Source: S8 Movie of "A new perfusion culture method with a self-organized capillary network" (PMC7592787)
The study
The authors grow human umbilical vein endothelial cells (HUVECs) in a fibrin/collagen gel, with lung fibroblasts at the dish edge, in a glass-bottom dish split by a glass separator. After about a week the network is cut open on both sides and medium is loaded on one side only, so that a difference in liquid level, not a pump, provides the driving pressure.

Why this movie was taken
It belongs to the tests of blood cells together with the cultured vessels. HL-60, a human leukemia line, was suspended in medium and applied to one side of the dish. Green: HL-60 cells (CellTracker Green in the methods). Red: the HUVEC network (the caption says RFP; the methods and related figure say rhodamine UEA-I lectin). The grey background appears to be transmitted light. Single panel, 512 x 512 pixels, Nikon A1R microscope. Frame interval and scale are not stated, nor whether these cells were DMSO-differentiated or TNF-α was used.

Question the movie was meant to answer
How do the HL-60 cells behave over time, and where are they relative to the endothelial network?

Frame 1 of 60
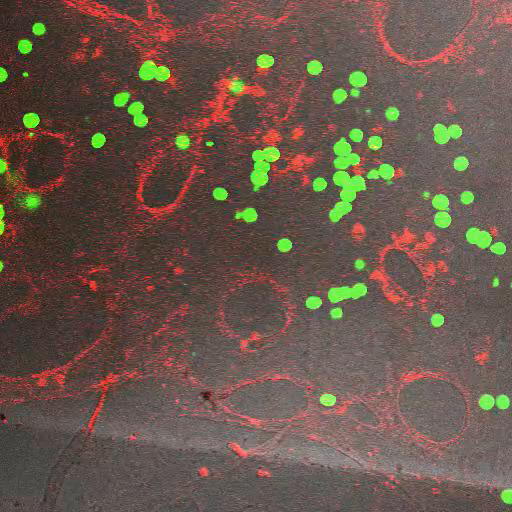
HUVECs in a fibrin/collagen gel, supported by lung fibroblasts, self-organize into endothelium-lined tubes. Once the network is cut open on both sides, a difference in medium level can push fluid through any lumens that connect. HL-60 cells, a promyelocytic leukemia line that grows in suspension, serve here as leukocyte-like cargo. The experiment asks whether they are carried along, lodge, adhere to the endothelium, or crawl and cross it.

At the start, many HL-60 cells are already among the endothelial structures, singly and in short chains or clumps. Nearly all are round, without an obvious leading edge or tail, so nothing yet suggests polarized crawling; a still image cannot separate drifting cells from arrested ones. The smaller labelled bodies may be fragments or cells mostly out of focus.

The endothelial label outlines closed loops, and nearly all HL-60 cells lie between these rather than inside them. Two exceptions overlap label: a sharp cell over the tapered, faintly labelled neck of an oval loop, and a blurred body over the rim of the leftmost loop, so probably at another depth. My reading is that the loops are endothelium wrapped around islands of gel, with the cells occupying a broad, interconnected lumen around them. Alternatively, the loops are lumens cut in cross-section and the cells lie outside, in or on the gel. One optical plane cannot decide; shared flow, or deflection at the loop walls, would favour the first.

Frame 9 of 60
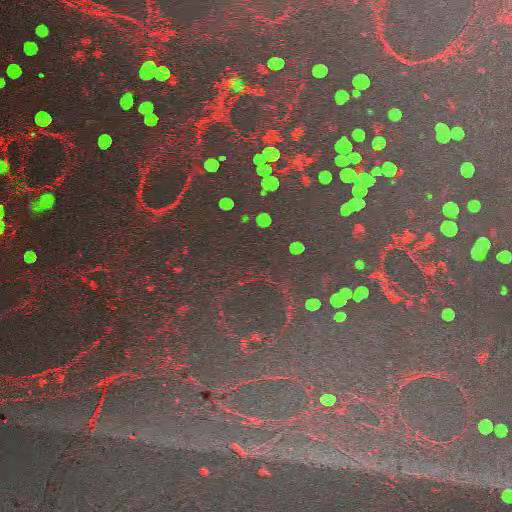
The HL-60 cells are now clearly being carried by a slow, shared flow. Most move the same way, away from the darker side of the field, while the endothelial outlines hold still, so this is not stage drift. The cells stay round, and small labelled fragments travel with them, which favours passive transport over crawling.

Speeds differ widely. One cell advances about two and a half diameters, a pair beside a lower loop nearly two, the next fastest about one and many less than one. A few stay put, including one on the endothelial strand between loops and one wedged between two lower loops. Depth in the flow, drag against a wall, or weak adhesion could each explain this, and the arrested cells may be bound or simply trapped.

The paths bend near the endothelium. The fastest cell crosses the labelled neck of the oval loop without pausing, at a place where the far arm's label is thin, then turns down beyond it; an opening, or a path above or below that wall, is likely. The pair slides down the outside of the lower loop. No cell enters the dark interior of any loop, which strengthens the reading of loops as endothelium-wrapped islands in a shared lumen. Some chains are loosening, as expected of weakly held cells.

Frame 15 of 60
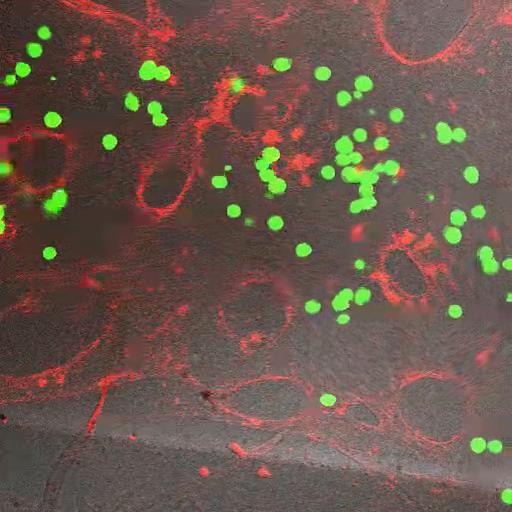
The flow continues at a similar slow pace, and differences between neighbouring cells now reveal its structure. The HL-60 cell that crossed the oval loop's neck leads in the open lane, covering just over one diameter; the next lane cells manage about three-quarters, and many near the upper strands only a fraction of that. This fits a channel profile with drag near the endothelium, though cells at different depths would look similar.

The aggregates show local holding. In the large central clump and the neighbouring short column, upper cells barely move while lower ones swing downstream, so the clumps bend as if held at one end. Labelled endothelial patches lie close by, so weak adhesion or snagging is plausible. The pair on the upper strand, the cell at its junction and the cell between the lower loops remain arrested and show no spreading.

The pair beside the lower loop moves as fast as the leading lane cell, passing down around the loop's outside, across and slightly against the main stream. It is probably in a strong side branch, so closeness to an endothelial outline alone does not set speed. Still no cell visibly enters a loop's interior or crawls.

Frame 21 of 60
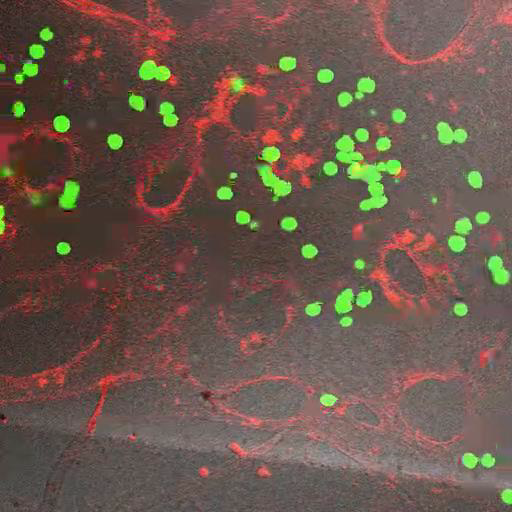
The slow flow continues, still feeding cells in upstream and carrying others out downstream, and the HL-60 cells now trace a split around the leftmost loop. One cell rises slightly as it approaches the loop, another dips after passing its crest, while a clump and a single cell slide along below it. This divided stream further supports the loop being an obstacle, probably an endothelium-wrapped island of gel.

Wall drag alone does not explain the speeds. A pair close to the upper strand advances nearly as far as the fastest lane cells, just under one diameter, while one cell in the open lane covers less than half that. The pair passing the lower right loop covers slightly more than one. Depth in the flow or transient contacts probably contribute.

The short column now breaks from its anchor: by frame 19 a gap opens between its top cell and the neighbouring arrested cell, which stays beside the endothelial patches. The column's hold was therefore a weak contact, probably cell to cell. The central clump remains held at its upper part while its lower cells swing downstream. The group upstream of the small thick-walled loop barely moves, perhaps in slack flow. Arrested cells remain rounded, so firm adhesion with spreading, or crossing of the endothelium, is not evident.

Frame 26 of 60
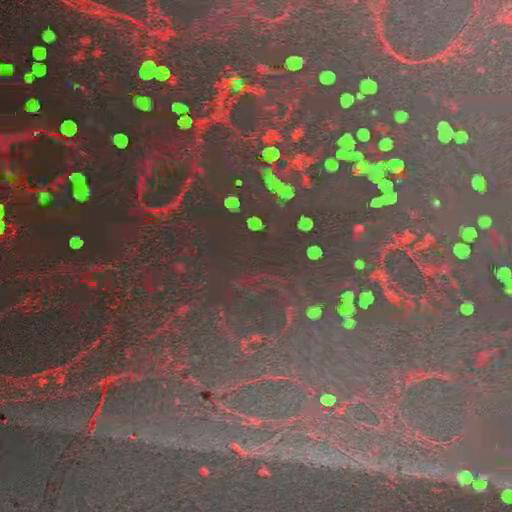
The two streams that split around the leftmost loop now converge on its downstream side, as expected for flow closing behind an obstacle. The HL-60 cell that crossed above the loop drifts downward, while the clump and single cell that passed below move upward. The clump also rotates, its end farther from the loop advancing much more than the end near it. Slower fluid beside the endothelium would turn it this way, although a brief attachment at the near end could do the same. A further cell sharpens just below the loop, so cells are also moving in depth.

The fastest cells in the open lane still advance about one diameter, so the driving flow has not noticeably faded. A pair upstream of the endothelial junction has moved almost as far and is now close to that strand, a useful test of whether cells are diverted or caught there. The short column draws farther from the arrested cell it left, and the central clump's lower cells keep swinging downstream.

The pair that passed the lower right loop covers more than a diameter and its leading cell reaches an edge visible in transmitted light, perhaps a border of the gel or of the separator. The long-arrested cells remain in place and rounded, with no visible spreading or crossing.

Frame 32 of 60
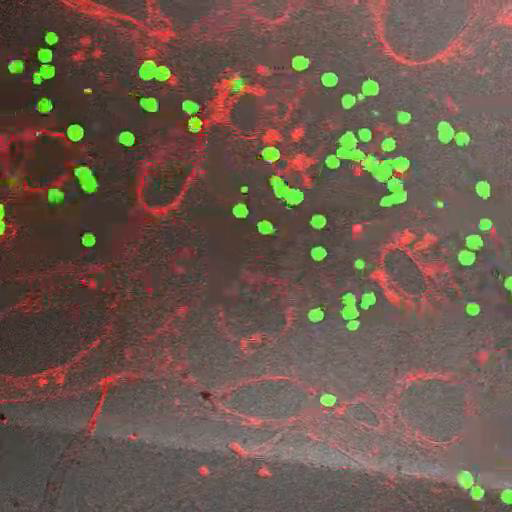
The slow flow is now testing individual contacts with the endothelium. The HL-60 pair upstream of the junction reaches the strand, its lower cell seemingly touching the edge of the label. It slows slightly over the last frames and its two members separate, one veering above the strand's end and the other below. Fluid dividing around a wall would do this; brief adhesion could add to it, but neither cell has stopped or spread.

A real stop does occur past the lower right loop. There the upper cell of the travelling pair comes to rest on the edge seen in transmitted light by about frame 28 and then does not move. Its partner continues at roughly half its former pace. Slower fluid there, a snag or weak adhesion could each contribute.

The short column, already free at its upper end, moves farther downstream as a unit. The large clump remains anchored at its upper part and keeps stretching, while a cell drifting in from upstream comes up against that held part.

Between the two left loops, a lone cell creeps at about half its neighbours' pace, perhaps in sheltered fluid between obstacles. The fastest lane cells advance about nine-tenths of a diameter, so the driving flow is essentially sustained. Still no cell visibly enters a loop's interior.

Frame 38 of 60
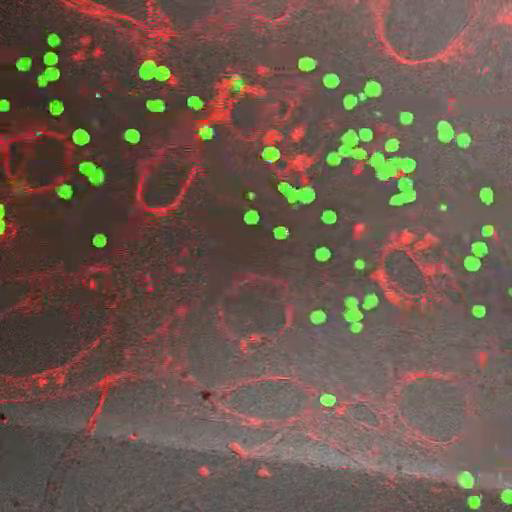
The endothelial junction now acts as a flow divider that one HL-60 cell has passed. The lower cell of the pair speeds up as it goes below the strand's end, towards the gap above the neighbouring loop, while its partner slows in the forward direction and edges up along the strand. The passing cell overlaps well-labelled endothelium but stays round and does not pause. Being carried over or under that wall at another depth, or through an opening outside this plane, is likelier than crossing the endothelium.

The large central clump is coming apart: its upstream cells hardly move, its lower cells advance, and a gap appears between them. Drag is apparently overcoming weak cell-cell contacts before the anchored part releases. The short column keeps turning into line with the flow, leaving the arrested cell behind. Far downstream, one cell inches away from a stationary pair. Past the lower right loop, a clear gap opens as the moving cell leaves its stopped partner.

The fastest lane cell covers slightly more than one diameter, so the drive persists. Long-arrested cells remain rounded.

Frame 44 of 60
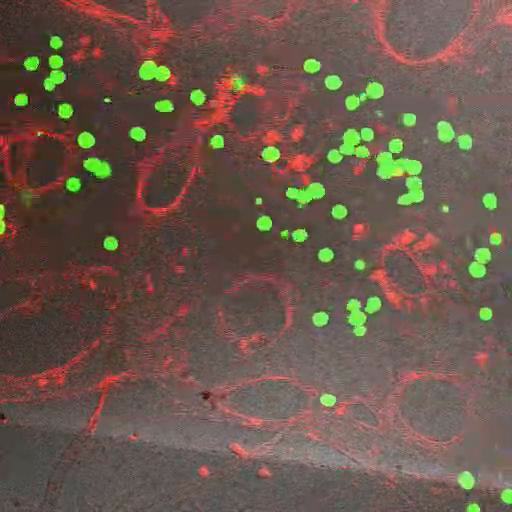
The passage below the junction is now clean: the HL-60 cell that had overlapped endothelial label is downstream of the strand and almost one diameter farther on, still round and without pausing. A path over or under the wall, or an opening outside this plane, explains this better than transmigration, which normally involves firm arrest and shape change. Its former partner creeps up along the strand, less than half a diameter in this interval, perhaps in slack fluid beside the wall. The next pair is approaching that wall.

The fastest cells are in the open lane and cover about one diameter or slightly more, so the driving flow persists. One lane cell leaves a slowly moving labelled fragment behind it. A blurred labelled body also shifts beneath the leftmost loop's rim, probably a cell at another depth.

The short column now lies along the flow, while the central clump's lower part pulls slowly away from its almost stationary upstream cells. Past the lower right loop, the stopped cell stays on the edge seen in transmitted light while its former partner drifts out of view. Long-arrested cells show no spreading.

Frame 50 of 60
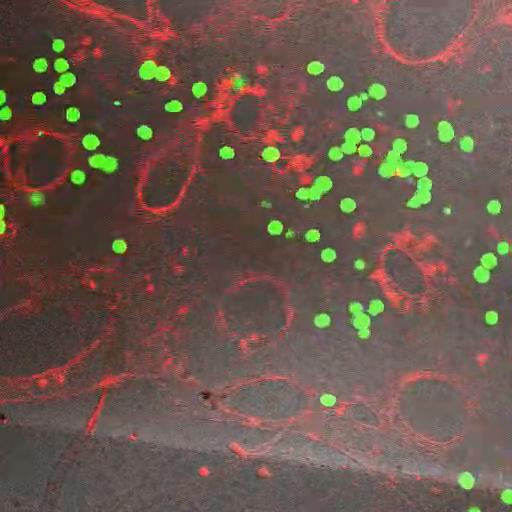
The flow is still moving cells in depth as well as along the plane. The blurred HL-60 cell below the leftmost loop moves downstream while its signal brightens and sharpens, so it is probably entering the focal plane. Some small fragments in the lane dim and blur as if leaving it. Depth differences could thus explain part of the spread in speeds.

At the endothelial divider, the cell that passed below the strand moves obliquely downstream almost one diameter. Its former partner rises more than half a diameter along the strand, faster than in the previous interval. A diverging side stream is therefore likelier than strengthening adhesion.

In the central clump, some upper cells now move too, while its upstream edge remains held. Fresh cells enter upstream and the fastest covers about one diameter, indicating sustained drive. The long-arrested cells stay rounded; none visibly spreads or crosses endothelium.

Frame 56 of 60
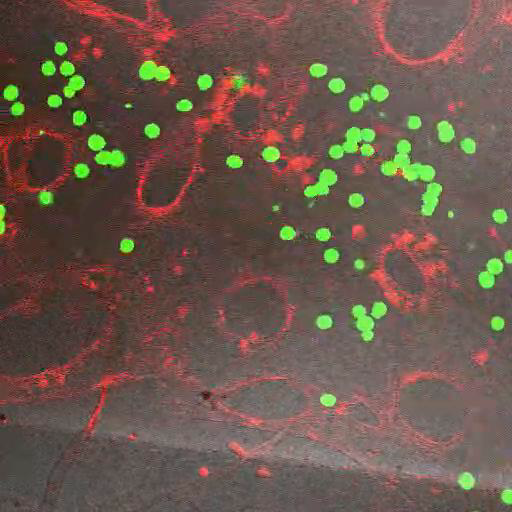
The same flow keeps carrying HL-60 cells, and newcomers are retracing earlier paths. Two cells entering upstream rise slightly as they near the leftmost loop, as an earlier cell did, so the endothelium-wrapped obstacle, not each cell's behaviour, probably sets the route.

At the divider, the former partners keep separating: one climbs beside the strand while the other moves obliquely down into the opening beyond. Neither slows or spreads, which favours diverging streams over adhesion.

The central clump keeps yielding at its free end. Its lowest cell advances about one diameter and the tail swings upright, its link to the cells above apparently thinning, while the upstream edge barely shifts. Weak cell-cell contacts are probably being pulled apart against a local hold.

The fastest upstream cell still covers about one diameter, roughly twice as far as several neighbours. The blurred cell below the leftmost loop sharpens further. Cells on the upper strand, beside the patches and between the lower loops remain arrested and rounded, with no visible crossing.

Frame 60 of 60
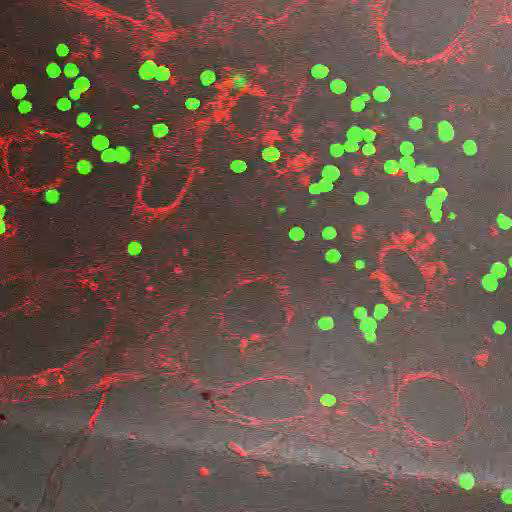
The HL-60 cells are still being carried at the end of the movie by a flow that has not visibly weakened. Over this shorter interval the fastest cells, both upstream and in the open lane, advance just over half a diameter, the same pace as before. At the divider, the former partners keep separating, and the next cell nearing the strand also begins to rise, supporting a diverging stream.

The central clump's lower tail moves about half a diameter and its thinned link to the cells above appears to part, while the clump's upstream edge hardly shifts. The once-blurred cell below the leftmost loop passes its lower edge rounded and sharp.

Overall, this movie shows leukocyte-like cells drifting around endothelial outlines, probably inside a shared lumen, though one plane cannot prove that. A minority stays arrested, including those on the upper strand, beside the patches, between the lower loops, and a pair far downstream that touches no loop. Another stopped during the movie, on the edge past the lower right loop. Weak adhesion or trapping could hold them; without visible spreading or crawling, transmigration is not shown.

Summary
HUVECs in the gel form endothelium-lined boundaries, and a medium-level difference can drive fluid through connected lumens. From frame 1 to 60, the endothelial outlines keep their places while round HL-60 cells drift past in a slow, shared flow. By frame 21 they divide around the leftmost loop, and by frame 26 the two streams converge behind it. From frames 32 to 44 a pair separates at an endothelial strand: one cell is swept below it, while the other climbs beside it through frame 60. The loops therefore act as obstacles, probably gel islands wrapped by endothelium within a broad lumen.

Local holds compete with drag. The short column breaks from an arrested cell by frame 19, and the central clump stretches and fragments from frame 38 onward. Some cells stay arrested throughout, and one stops by frame 28. New cells keep entering upstream and the fastest lane cells cover about one diameter per six frames, so the drive persists to the end. Nearly every image is held for two frames (31 distinct images), and without a frame interval and scale real speeds and shear cannot be calculated.

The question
The movie answers the question partly. It shows behaviour well: most HL-60 cells are carried passively, split and rejoin around endothelial outlines, and remain round (frames 21, 26, 32, 50 and 60). A minority stays arrested on the upper strand, beside endothelial patches, between lower loops and in a pair far downstream (compare frames 1 or 32 with 60).

Location is less certain. Cells travel between the loops, and no sharp cell enters a loop's dark interior, so a shared lumen around gel islands is likely. The paper's bead and red-cell movies (S1 and S2) support this: beads divide around similar loops, and red cells fill the space around a disc that stays empty. Two HL-60 cells do cross labelled endothelium near the oval loop without pausing (frames 1 to 7 and 34 to 40), and blurred cells emerge from under the leftmost loop's rim. They probably pass at another depth or through an opening, which one plane cannot settle; nor can it exclude fluid passing outside the endothelium. Crawling, firm adhesion with spreading, and transmigration are not shown.

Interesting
1. One of the paired cells that pass the lower right loop, at first among the fastest in the field, stops by about frame 28 on an edge seen in transmitted light and stays through frame 60. Its partner slows to about half its pace there but moves on. Another arrested cell sits just beyond the same edge. Slower fluid plus a snag is plausible, and adhesion is possible; the stop is clear, its cause is not. Blocking selectins or integrins, removing calcium, or stepping up flow could separate these.

2. A cell approaching the small thick-walled loop slows progressively (frames 21, 32, 50, 60), while another lane cell veers above the loop. A stagnation zone is likely, and could lengthen leukocyte contact with endothelium; drift into slower depths is an alternative. Tracer beads and z-stacks would map it.

3. The cell left by the column stays beside bright endothelial patches from frame 1 to 60, alone from frame 19. These patches might be activated or damaged endothelium, or lectin-binding debris; this is speculative, since other arrested cells lie away from them. In HUVEC monolayers, TNF-α raises E-selectin and the binding of differentiated HL-60 cells (PMC6459912). E-selectin, ICAM-1 and viability staining, with and without TNF-α, would test it.

